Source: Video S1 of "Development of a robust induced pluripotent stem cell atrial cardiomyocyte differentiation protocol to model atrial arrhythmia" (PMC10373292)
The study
The authors compare ways of turning human induced pluripotent stem cells (iPSCs) into atrial cardiomyocytes, varying retinoic acid timing and growth factor dose, and test the electrical behaviour of the resulting beating cell sheets.

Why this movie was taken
It belongs to a test of how atrial monolayers respond to tachypacing (10 Hz burst pacing for 30 s, in 6-well format). It is a single-panel greyscale fluorescence recording. The related figure describes such recordings as optical maps of calcium transients; the calcium dye in the methods is Cal-520 AM (brighter when calcium rises). Signals were normalised over a sliding window of 100 frames to amplify them, so brightness is relative. The methods give 5 ms per frame for acquisition, but the movie's own frame interval is not stated. No clock or scale bar is visible in the two frames supplied. The iPSC line, and whether any pacing falls within the clip, are not stated.

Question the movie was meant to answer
What spatial and temporal pattern of activity does an atrial monolayer show in a tachypacing experiment?

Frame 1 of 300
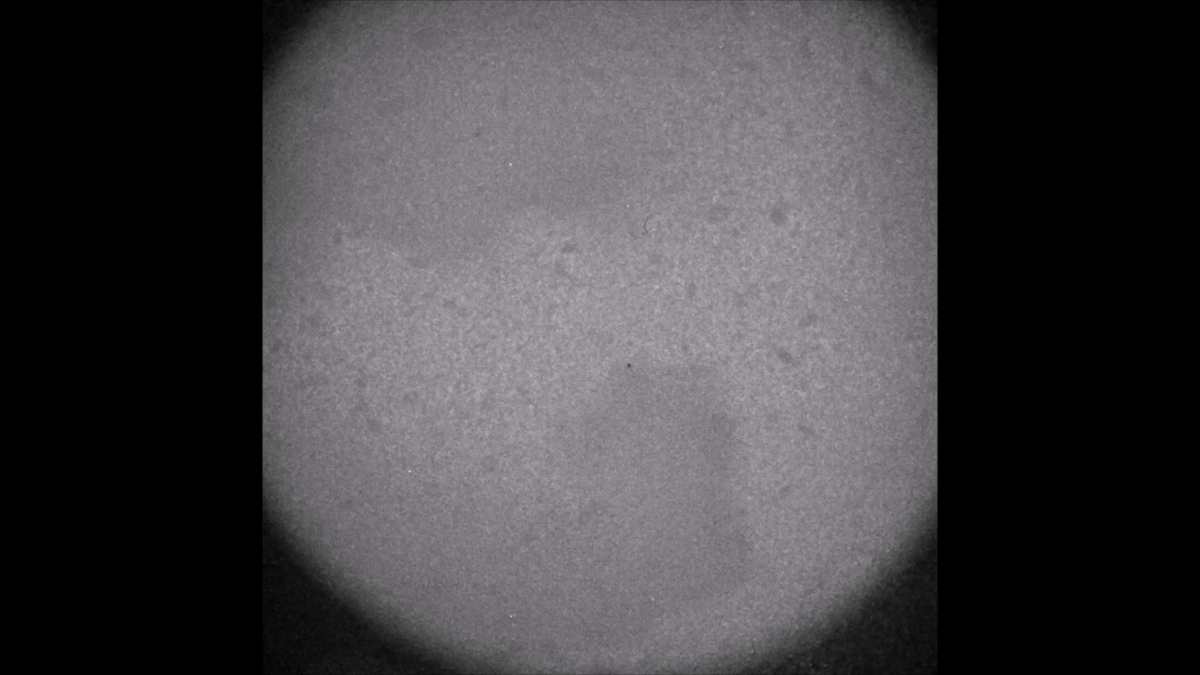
This is a confluent sheet of iPSC-derived atrial cardiomyocytes, coupled through gap junctions so that an action potential in one cell depolarises the next. In cardiomyocytes generally, each action potential opens L-type calcium channels, the entering calcium releases more from the sarcoplasmic reticulum through ryanodine receptors, and SERCA and the sodium-calcium exchanger then clear it. Cal-520 brightens with that transient, so it reports excitation indirectly: it rises just after the membrane depolarises, and its slow decline is not a direct record of repolarisation. The experiment asks whether 10 Hz bursts, which leave little time for recovery, disturb orderly spread. Short atrial action potentials and slow conduction would favour waves that break and re-enter tissue that has just recovered.

The sheet is already out of step with itself. Cells in a broad band across the middle and along one flank carry higher calcium, while the tissue beyond the band and a tongue-shaped territory indenting it are lower. Some borders are abrupt, as expected where a calcium upstroke meets resting cells; others fade, as in gradual decay. This probably captures a curved wave in transit, possibly one turning around the tongue. Uneven dye loading or the sliding normalisation could also contribute, and a single frame gives neither direction nor proof of re-entry or pacing. Small dim patches may be gaps or poorly loaded cells.

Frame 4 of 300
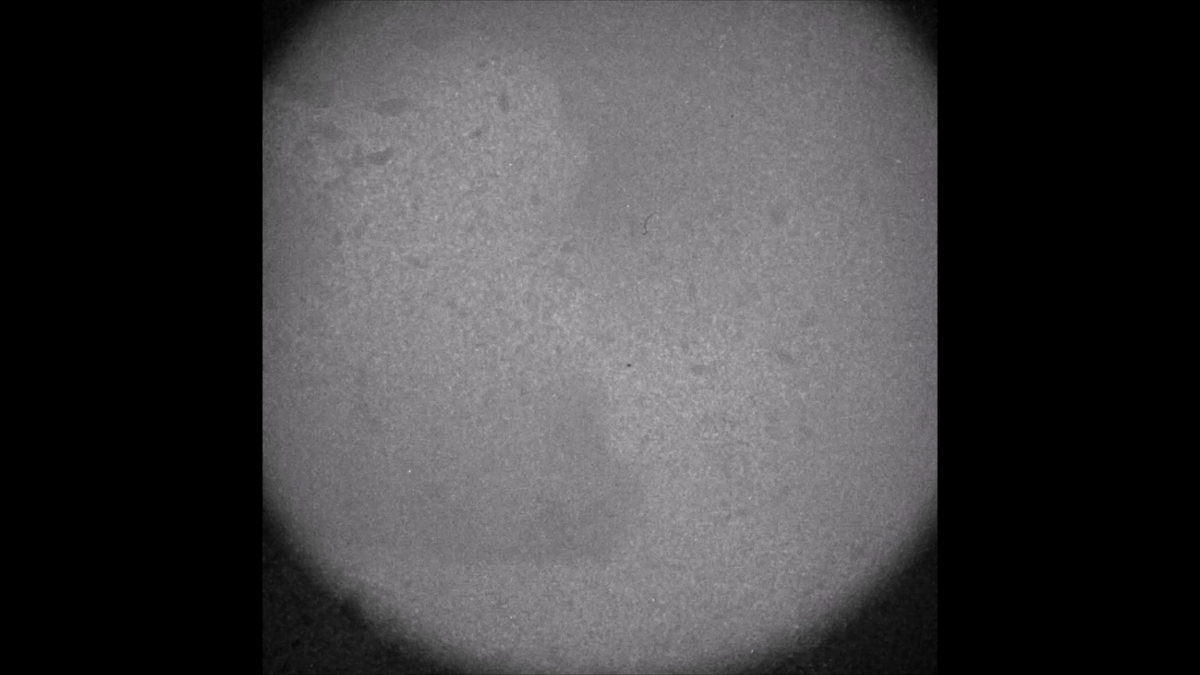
The sheet is conducting at least two excitation fronts at once, and both turn clockwise. On one side, cells above the mid-sheet band reach their calcium upstroke row by row, and the front then bends across toward the opposite flank. Meanwhile another front invades the tongue territory from its outer flank and from the lower edge of the view. The tongue is therefore recovered, excitable tissue being activated, rather than an obstacle the wave circles, as I had suggested.

Behind the fronts, calcium falls gradually in the upper far flank and the lower near side, consistent with SERCA and exchanger clearance restoring cells for the next activation.

Two fronts with the same handedness, joined by a central zone of raised calcium, suggest a two-armed spiral or neighbouring rotors. A single pacing site would be expected to send waves outward instead. No cell has yet been followed through a full cycle, so sustained re-entry remains unproven, and the unknown frame interval and scale rule out a conduction velocity.

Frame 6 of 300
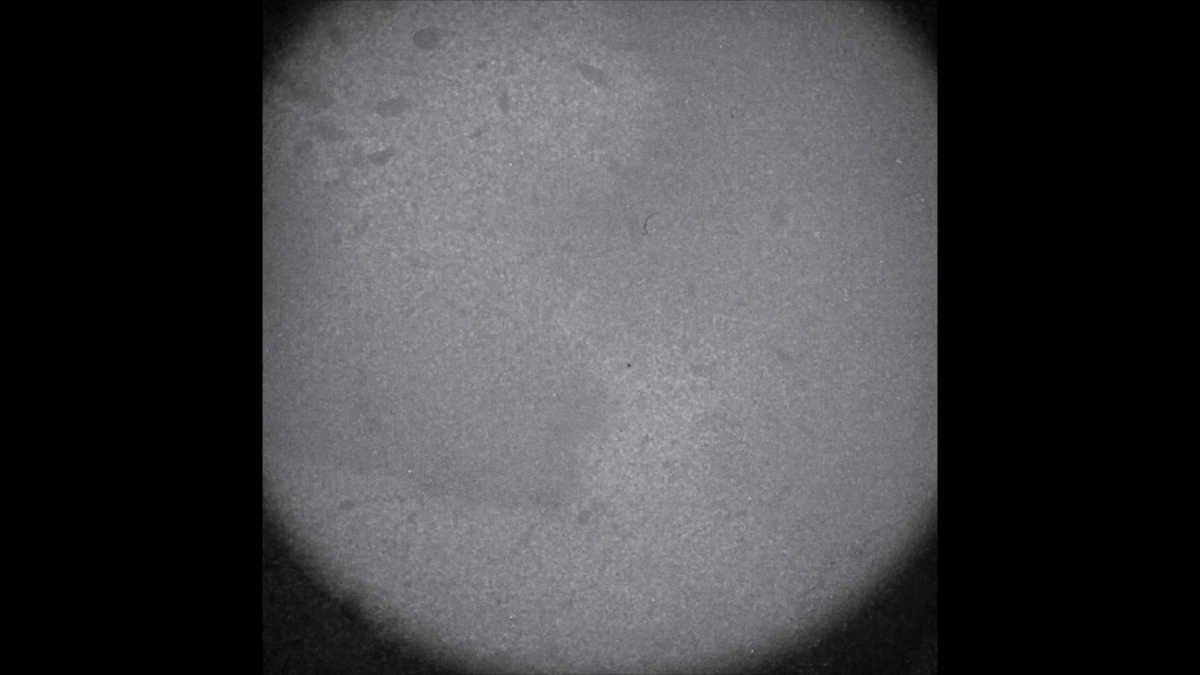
The sheet keeps both clockwise fronts running. Upper cells activate as far as the upper margin of the view while that front sweeps toward the opposite flank, and lower cells activate inward from the lower edge of the view and across into the tongue, which shrinks. Each front advances progressively between frames, as expected for cell-to-cell spread through gap junctions.

The tissue behind them recovers. Calcium falls in the mid-sheet flank that was high before, and the bridge joining the two arms fades near the centre, with the upper arm's inner end now further out. The arms therefore look more like separate waves with broken ends than a single connected band, which still fits a two-armed spiral or paired rotors. The lower front is closing on this recovering flank, but re-excitation has not yet been seen.

Fixed dark patches stand out as their neighbours light up and blend in where calcium falls. They are probably gaps or cells that respond weakly or hold little dye, and the upper front passes them without visibly breaking.

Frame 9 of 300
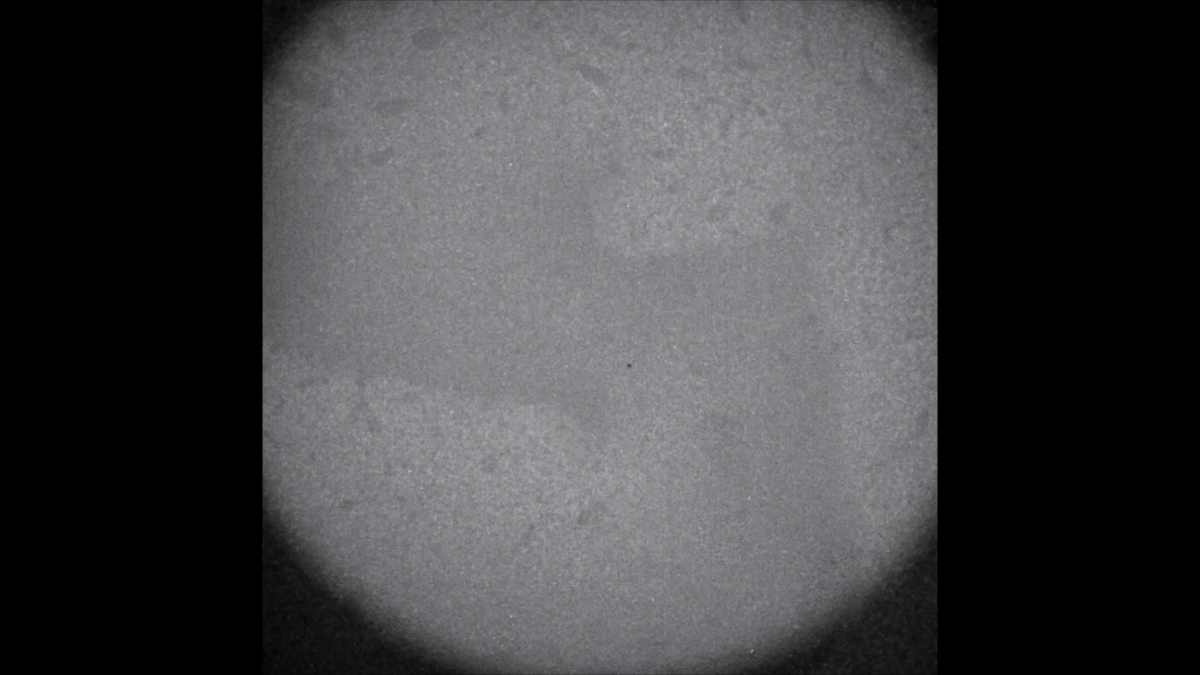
The sheet now carries a third excitation front, so the two-armed picture is incomplete. Cells along the flank opposite the tongue reach their calcium upstroke first at the edge of view, and activation then spreads inward. This wave merges with the upper one near the upper far side. Where such fronts meet, they generally extinguish each other because each has refractory tissue behind it. The new wave may have come round outside the view, from another rotor, or from a focal source.

The earlier fronts keep turning clockwise: the upper one's inner part swings from moving across to moving down toward the centre, while the lower one climbs, filling much of the tongue. Behind them, calcium declines in the upper near side and around the lower margin. The turning inner ends strengthen the case for rotation, probably pivoting where recovery and excitation meet. The lower front has reached the edge of the recovering near flank, but a full cycle there is still not established.

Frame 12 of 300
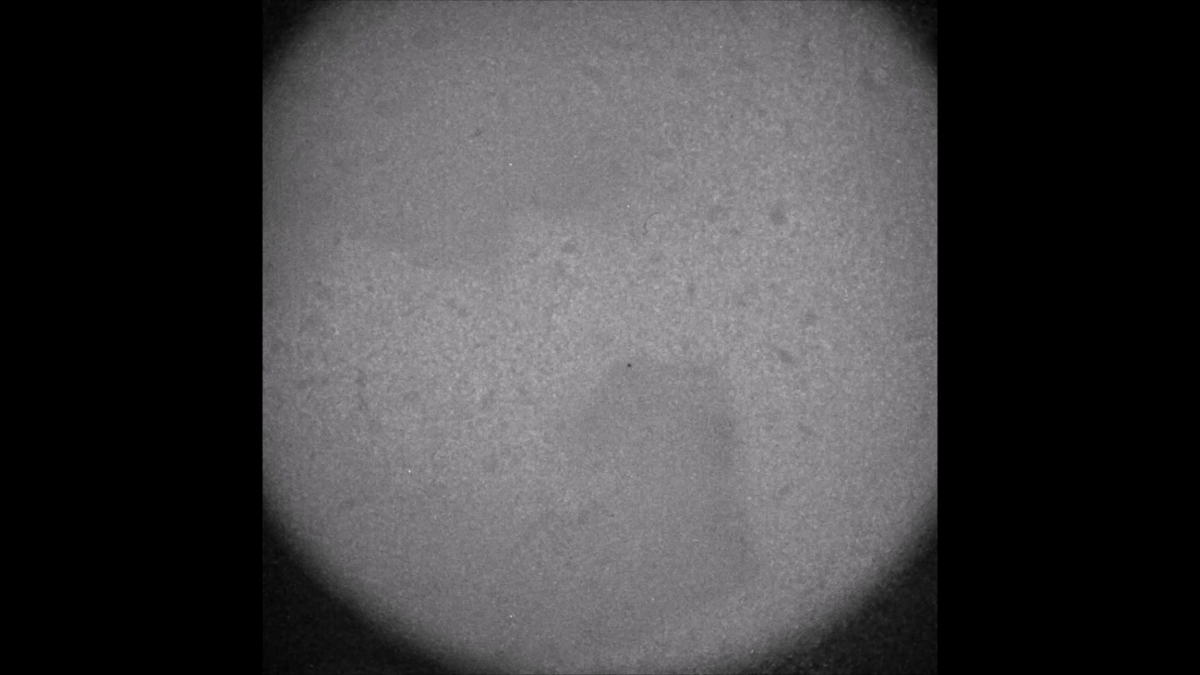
The sheet has now re-excited the near mid-sheet flank, completing the high, recovered and high-again cycle that earlier notes lacked. The lower front climbs through this flank while the upper front descends and its inner end curls toward it. They meet near the centre, restoring a band of high calcium across the sheet with a low tongue below. At the contact, the facing waves probably extinguished each other, leaving one front directed into the recovered upper tissue and another into the tongue.

The far-margin wave met the outgoing upper front in the upper far flank at about frame 9, while its lower part carried on inward. It now invades the tongue from its outer side, so it supplies the outer reach of the lower rotation instead of being a continuation of the upper arm. Its route outside the view cannot be seen.

Frame 12 nearly repeats frame 1, so a cycle takes about 11 frames. In that time activation has swept once round each of two points, one in the upper centre and one in the lower centre, about a third of the view's width apart. This fits two neighbouring clockwise rotors, although one return cannot show that they persist or exclude outside sources.

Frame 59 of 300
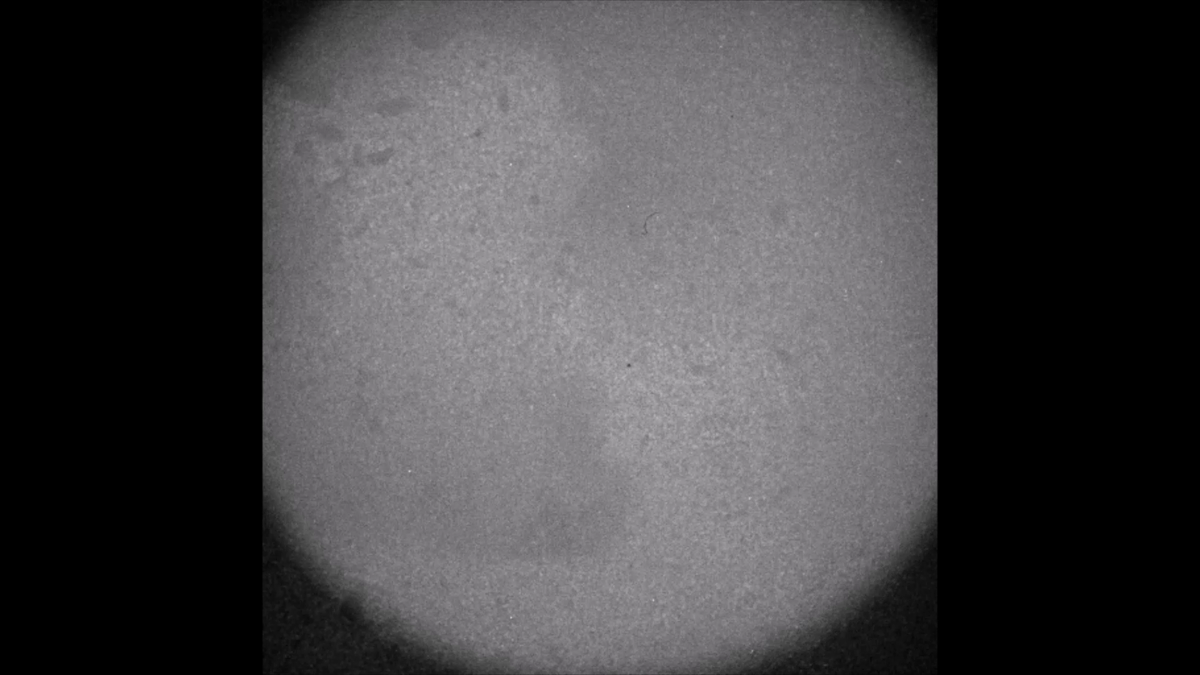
The sheet is sustaining organised re-entry: the same clockwise circulation seen earlier is still running, with no visible drift of its centres and no breakup into disorder. The activation pattern returns about every 11 frames, as it did near the start, with the front again crossing the upper near flank while recovered tissue in the lower near side is invaded from the tongue side and the lower edge of the view.

Each rotor completes one turn per cycle, and both turning points sit almost exactly where they were in the first cycle. Between them the upper rotor's descending front and the lower rotor's climbing front keep meeting and separating, which locks the two to a common rhythm. On the far side, cells at the margin still activate before the upper front reaches them, so no single arm can be followed all the way round the pair.

Such stability suggests that conduction is slow enough, and refractoriness short enough, for each front to find recovered cells. Two same-handed rotors fit best, though sources outside the view remain possible. Normalised brightness cannot show whether transient amplitude has changed.

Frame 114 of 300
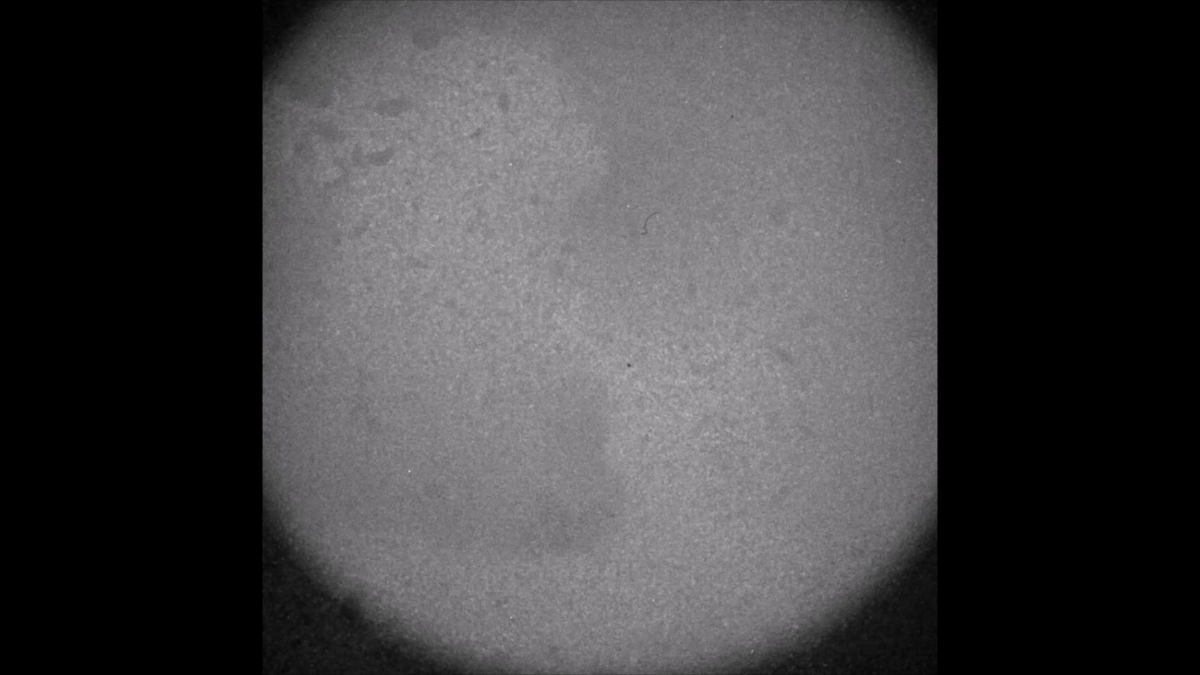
The sheet has carried the same re-entry through five more activation cycles, still about 11 frames each, with no visible slowing, termination or breakup. The upper near front and the recovered territory in the lower near side return to almost the same places, and the two turning points have not measurably drifted.

In each cycle, calcium rises abruptly at a front, within one or two frames, and then falls over several frames, leaving recovered cells ahead of the next arrival. The two inner ends curl toward each other, meet near the centre and form a bridge of high calcium. From it, one front moves into the upper sheet and the other into the tongue.

The bridge therefore belongs to both rotors: each turns once per 11 frames, and because both turn clockwise their fronts run in opposite directions through the tissue between them and collide there every cycle.

The fixed dim patches lie away from the turning points, so these probably pivot around refractory tissue, although subtle local differences could anchor them. Sources outside the view remain possible.

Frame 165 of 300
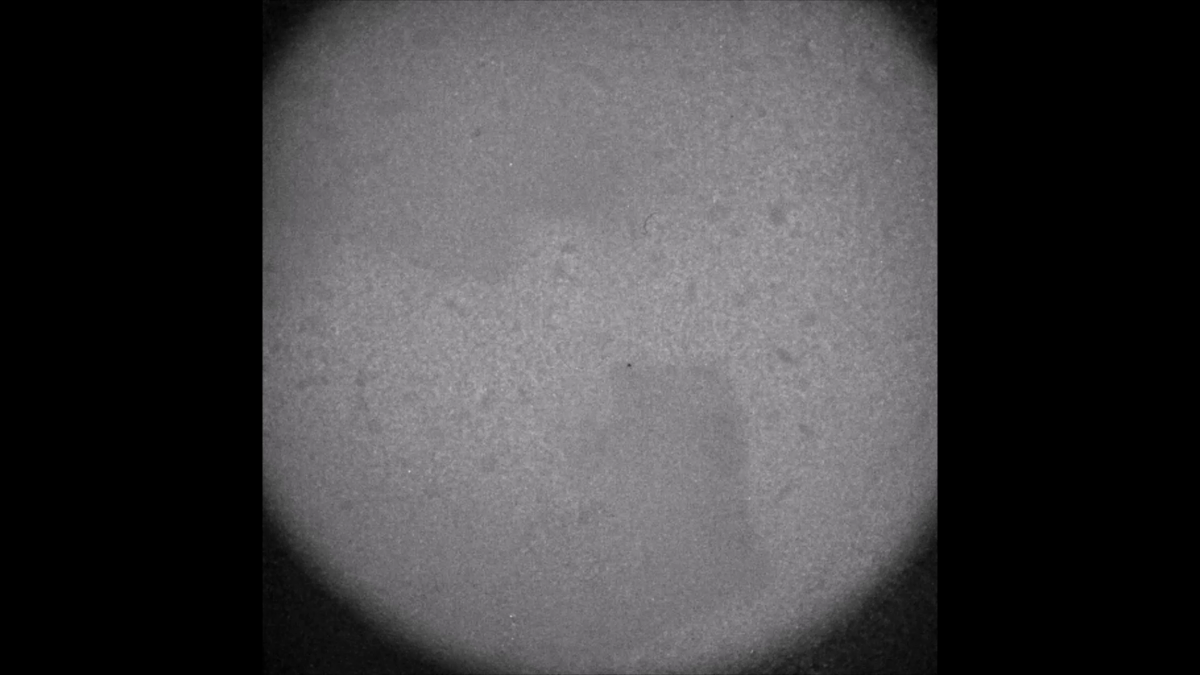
The sheet keeps up the same re-entry with no visible loss of stability. Pattern matches at frames 114 and 158, and again at 154 and 165, put activation at almost exactly 11 frames per cycle. The inner ends still curl clockwise, meet near the centre and leave recovered tissue in the tongue and upper near sheet. Such regularity suggests that each rotation meets cells at much the same stage of recovery.

The far flank again activates from the margin inward: a front enters there while lower-calcium tissue still separates it from the upper arm, and the two then merge. It may have travelled round outside the view or have another source.

Almost all of the signal so far follows this single rhythm, with no second beat that would betray separate pacing. At the 5 ms acquisition setting, 11 frames would mean about 18 Hz, or 55 ms per turn. Rotors in human stem-cell-derived atrial sheets have been measured at about 312 ms per turn [PMC5509676], so the movie's frame interval is probably longer. Persistence favours self-sustained re-entry, though when pacing stopped is not shown.

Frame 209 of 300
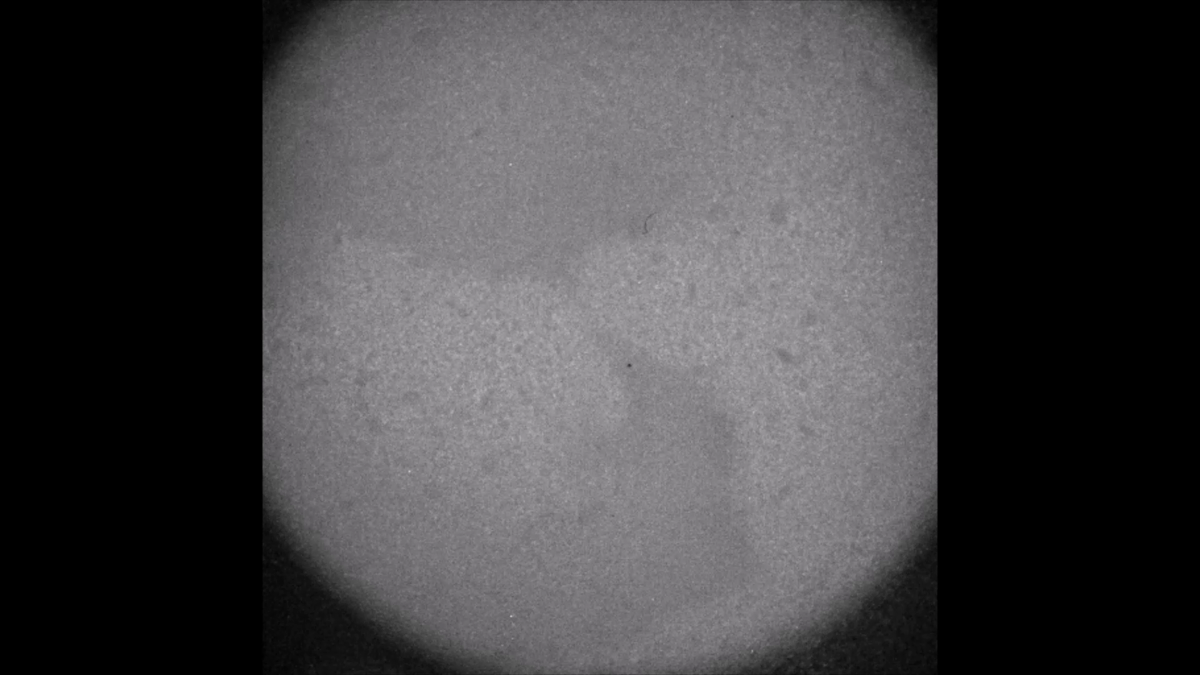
The atrial sheet remains in the same re-entry, but its upper rotor has begun to move. Four more cycles in 44 frames bring nearly the same outer pattern back at the same rate, with neither slowing, termination nor breakup. Meanwhile the upper turning point, fixed since the first frame, has shifted toward the far flank by a little under a tenth of the view's width, while the lower one has hardly moved.

Within the latest cycle, the central bridge releases one front into the upper near sheet and another into the tongue. They turn clockwise through opposite halves while calcium falls between them, until the bridge fades, then their inner ends curl in and rejoin. The far-margin front still appears separately before merging, so the outer circuit remains uncertain.

The shift shows at the junction: at the same phase the two inner ends were fused at frame 187, divided by a faint line at frame 198, and now leave a narrow recovered strip between them. The upper rotor now curls in from farther across. A pivot that migrates over several cycles was not firmly anchored to a structure, and probably turned around refractory cells. Slower local recovery or conduction could have pushed it, but calcium alone cannot show which.

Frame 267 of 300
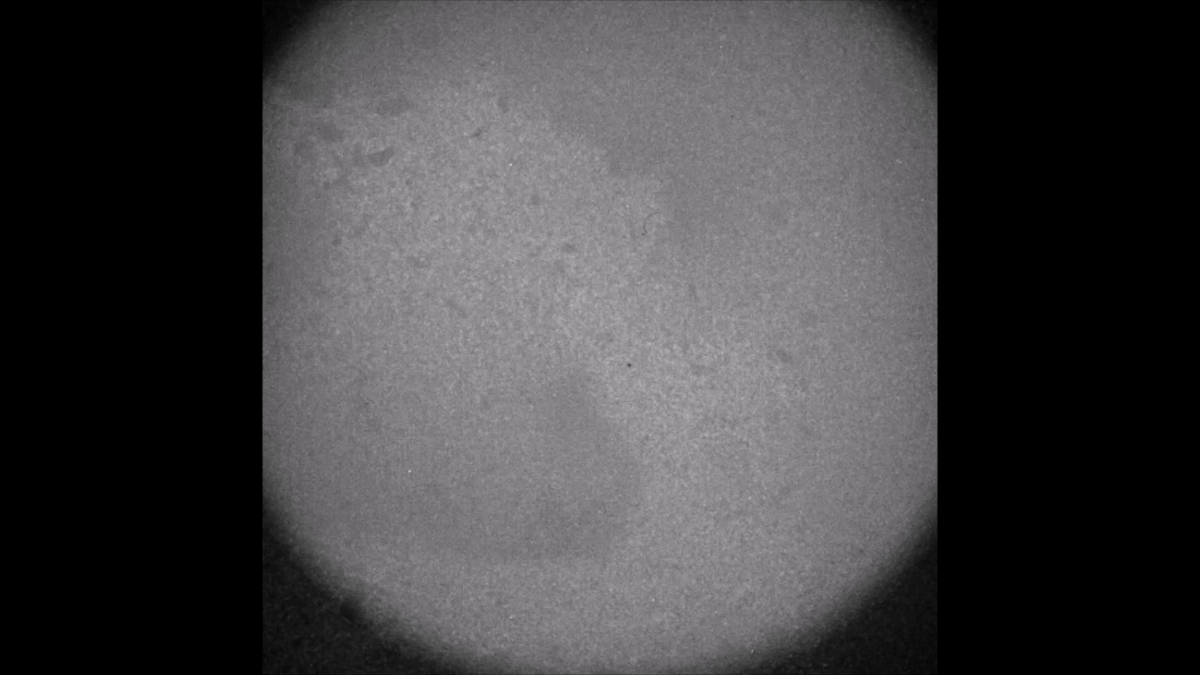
The atrial sheet still sustains the same clockwise re-entry, but both rotors now turn at new sites. By frame 264, five more cycles of about 11 frames have brought the outer fronts back almost to their frame 209 positions. There is no termination or spread into disorder, so recovery across most of the sheet still keeps pace with each returning front.

The centre has changed. The upper turning point has gone on toward the far flank, about a seventh of the view's width from where it began, and the lower one has since moved upward and toward the near flank by about a tenth. At frame 209 the two inner ends were almost touching; at the matching phase now a wider strip of low-calcium tissue separates them, because the two fronts approach from farther to either side. They still join by the next frame, and the current frame shows the rejoined bridge sending one front into the upper sheet and the other into the tongue.

Rotors that migrate without changing their cycle length probably shifted within tissue of similar excitability. Mutual influence of the neighbouring rotors or uneven recovery near the pivots could have moved them, but calcium alone cannot show refractoriness.

Cells at the far margin still activate separately before that front merges, leaving the outer circuit unresolved.

